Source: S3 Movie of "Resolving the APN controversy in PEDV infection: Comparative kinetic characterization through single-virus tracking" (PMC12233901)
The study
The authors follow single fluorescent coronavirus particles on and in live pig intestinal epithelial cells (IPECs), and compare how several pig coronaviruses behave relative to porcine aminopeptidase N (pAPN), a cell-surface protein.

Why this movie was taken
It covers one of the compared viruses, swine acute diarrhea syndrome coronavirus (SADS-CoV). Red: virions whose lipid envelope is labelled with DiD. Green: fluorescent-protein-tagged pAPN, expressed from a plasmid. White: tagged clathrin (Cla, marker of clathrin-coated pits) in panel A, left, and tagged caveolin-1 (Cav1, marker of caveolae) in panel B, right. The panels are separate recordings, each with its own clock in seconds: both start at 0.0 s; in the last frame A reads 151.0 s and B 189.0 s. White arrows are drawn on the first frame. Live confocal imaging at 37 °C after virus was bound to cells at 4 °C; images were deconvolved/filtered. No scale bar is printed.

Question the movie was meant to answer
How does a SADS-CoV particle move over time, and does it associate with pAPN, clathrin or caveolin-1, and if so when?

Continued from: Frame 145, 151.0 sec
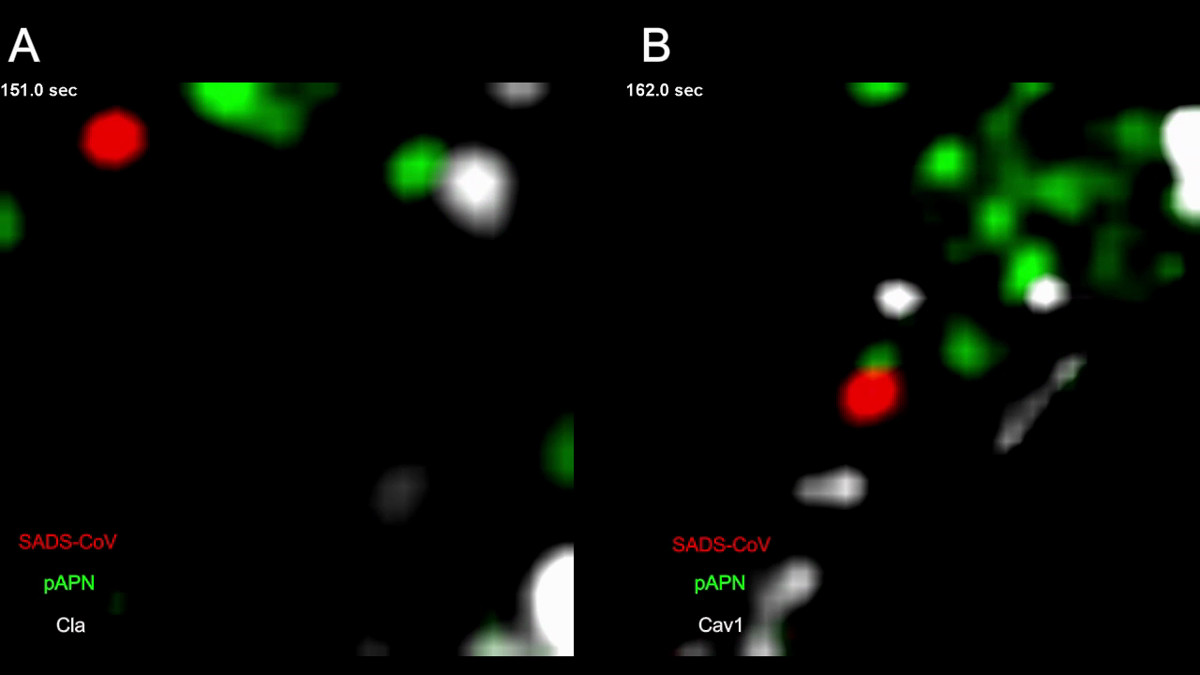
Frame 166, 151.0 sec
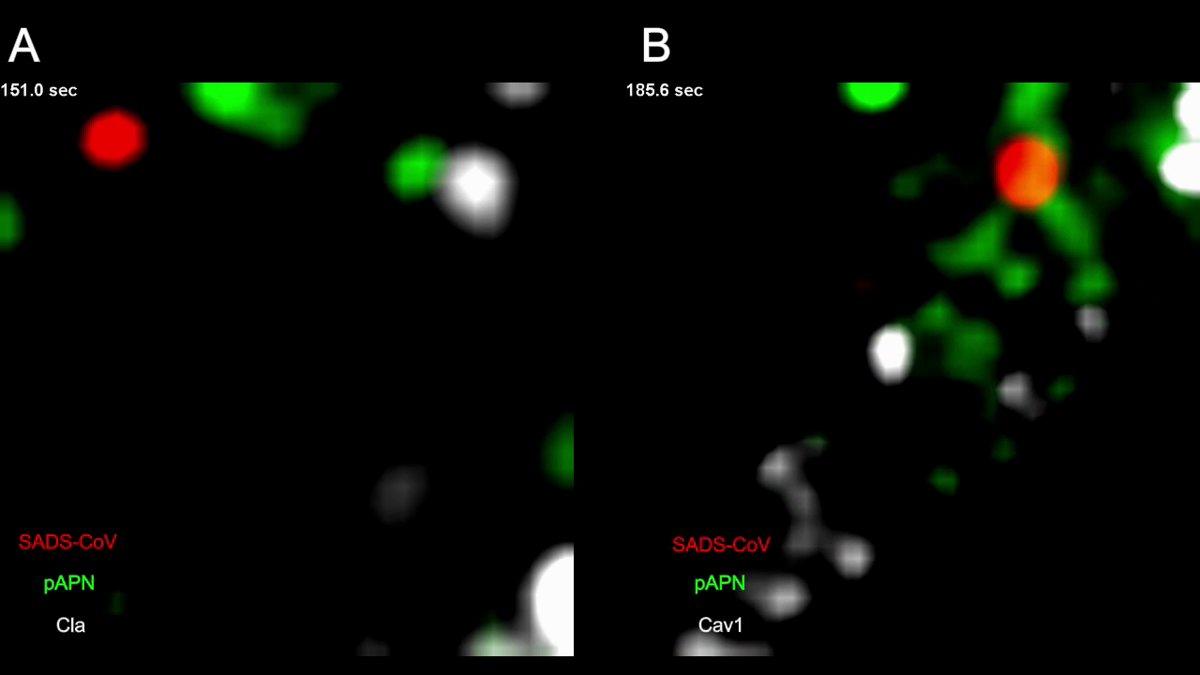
The SADS-CoV virion released from Cav1 now travels into the pAPN-rich network, where pAPN overlap becomes strong only after Cav1 is lost. Its step to 165.4 s, nearly two virion widths, is the longest it makes; smaller moves in the same general direction follow until 178.9 s, then it advances again by 182.2 s and nearly stops by 185.6 s. Directed movement with a pause fits a vesicle hauled along the cytoskeleton, although travel on the surface remains possible.

pAPN contact shifts from one edge to another and direct overlap is lost at 172.1 s, supporting my view that the contact at 162.0 s was an encounter. Overlap returns at 175.5 s, halves by 178.9 s, spreads across much of the virion by 182.2 s and persists at 185.6 s, where pAPN strands meet around it. While the virion advances by about its own width, the pAPN overlap moves from its lower side to its upper side and centre, as if it were crossing successive strands more than carrying one patch along. The virion may have joined a pAPN-containing endosomal network, but stacked membranes would look similar, and late overlap does not show receptor use. Cav1 spots stay behind without rejoining it. The clathrin recording has ended.

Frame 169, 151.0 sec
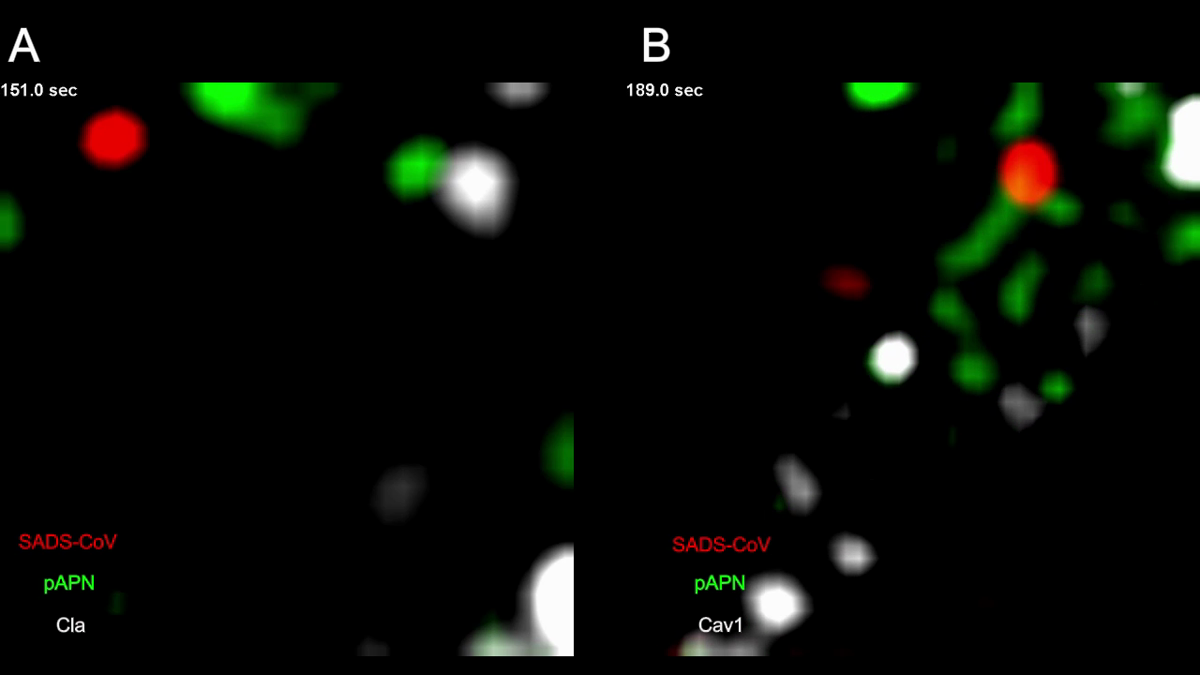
The SADS-CoV virion has paused within the pAPN network while the pAPN membranes keep remodelling around it. Between 185.6 and 189.0 s it hardly moves, yet pAPN overlap shrinks from much of the virion to its lower part. The strand above thins, one lower strand shortens to a stub, and the other lengthens where it meets the virion. Stable receptor binding should keep pAPN on the particle, so this weakens the idea of a fixed virion-pAPN complex. A virion held in or beside shifting, pAPN-bearing endosomal membranes fits better, though stacked membranes or a focus change could look the same.

Cav1 stays behind, with one spot now edged by pAPN without virus. A faint DiD spot brightens nearby, free of both markers, probably another particle coming into focus.

Across both recordings, the virion stays with clathrin or Cav1 for a long time, then separates and runs. pAPN overlap is brief or late, consistent with pAPN being dispensable, though neither recording directly shows scission or fusion.

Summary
SADS-CoV particles must attach to a gut cell and usually be taken up before fusion. Clathrin-coated pits and Cav1-rich caveolae are two possible entry routes. In both recordings a virion is held among coat proteins for a long time, then travels.

In the clathrin recording, the virion engages neighbouring clathrin by 6.4 s and shifts with it repeatedly. Clathrin covers and uncovers it (28.9, 57.8, 70.7 s), and the linked pair reverses direction at 106-112 s, the coat leading. The virion leaves from 115.6 s, is clear of the main coat by 122.1 s, and runs away from about 131 s until 151.0 s without detectable clathrin.

In the caveolin recording, a virion stays almost fixed from about 10 to 120 s while Cav1 spots exchange around it. It starts travelling near 148 s, loses Cav1 by 162.0 s, and enters the pAPN network, where it pauses at 185.6-189.0 s. Another virion-sized particle keeps a Cav1 partner for about 30-57 s while its pAPN overlap comes and goes.

Both runs are about 90% straight, whereas the held phases wander with little net progress. In PEDV tracking, this slow-then-directed sequence was read as entry (PMC8092227). Motor-driven vesicles are therefore likely, but internalisation, scission and fusion were not directly visible.

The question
The movie answers this partly. The virion moves little at first, then makes directed steps. Clathrin association is well supported from 6.4 to about 115 s, because virion and clathrin move together while the large clathrin mass stays still; they are apart at 125.3 and 151.0 s. Cav1 association is long but fluctuating, from about 10 to 158.6 s (30.4, 60.8, 131.6 s). It rests on persistence around a held particle more than on shared movement. Its length is compatible with the 118 ± 41 s reported for PEDV caveolae, but there Cav1 signal did not fall on entry (PMC8092227), whereas here Cav1 is left behind.

pAPN contacts with the main virions are brief during the coat-associated phases, unlike the strong, repeated overlap on the held PEDV particle in the companion caveolin recording. In the clathrin recording pAPN signal halves across the field after about 75 s, so later absence there is weak evidence. In the caveolin recording overlap strengthens only after Cav1 loss (about 175-189 s), shifts across the moving particle and shrinks by 189.0 s, resembling a late encounter more than receptor binding. One main virion per recording cannot establish pathway frequencies or pAPN independence.

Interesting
1. A weaker DiD spot remains in the abandoned clathrin at 125.3 s while the bright virion departs. Two particles may have shared one site, as trailing DiD lobes at 41.8 and 109.2 s also suggest, or the virion may have shed labelled membrane. I have low to moderate confidence. Dual labelling of envelope and nucleocapsid, with faster volumetric imaging, would separate these.

2. Clathrin stays with the virion for almost two minutes, about twice the 57 ± 28 s reported for entering PEDV (PMC8092227). The abandoned clathrin then loses about 70% of its signal in one step as they part, nearly vanishes at 134.9 s, regains less than half, and is almost gone by 151.0 s. This could be a slow pit that finally uncoats, or an endosomal clathrin patch, with focus changes adding fluctuation. The duration is fairly secure, its meaning is not. Imaging AP2, dynamin, auxilin and Rab5, with a pH-based scission assay, would distinguish them.

3. The virion in the caveolin recording enters a remodelling, strand-like pAPN network after losing Cav1. This may be an endosomal network reached by transport, or overlapping membrane. I have moderate confidence in the encounter and low confidence in the compartment. Rab markers, surface-only pAPN labelling and microtubule disruption would test it; pAPN-knockout cells would show whether receptor function matters.

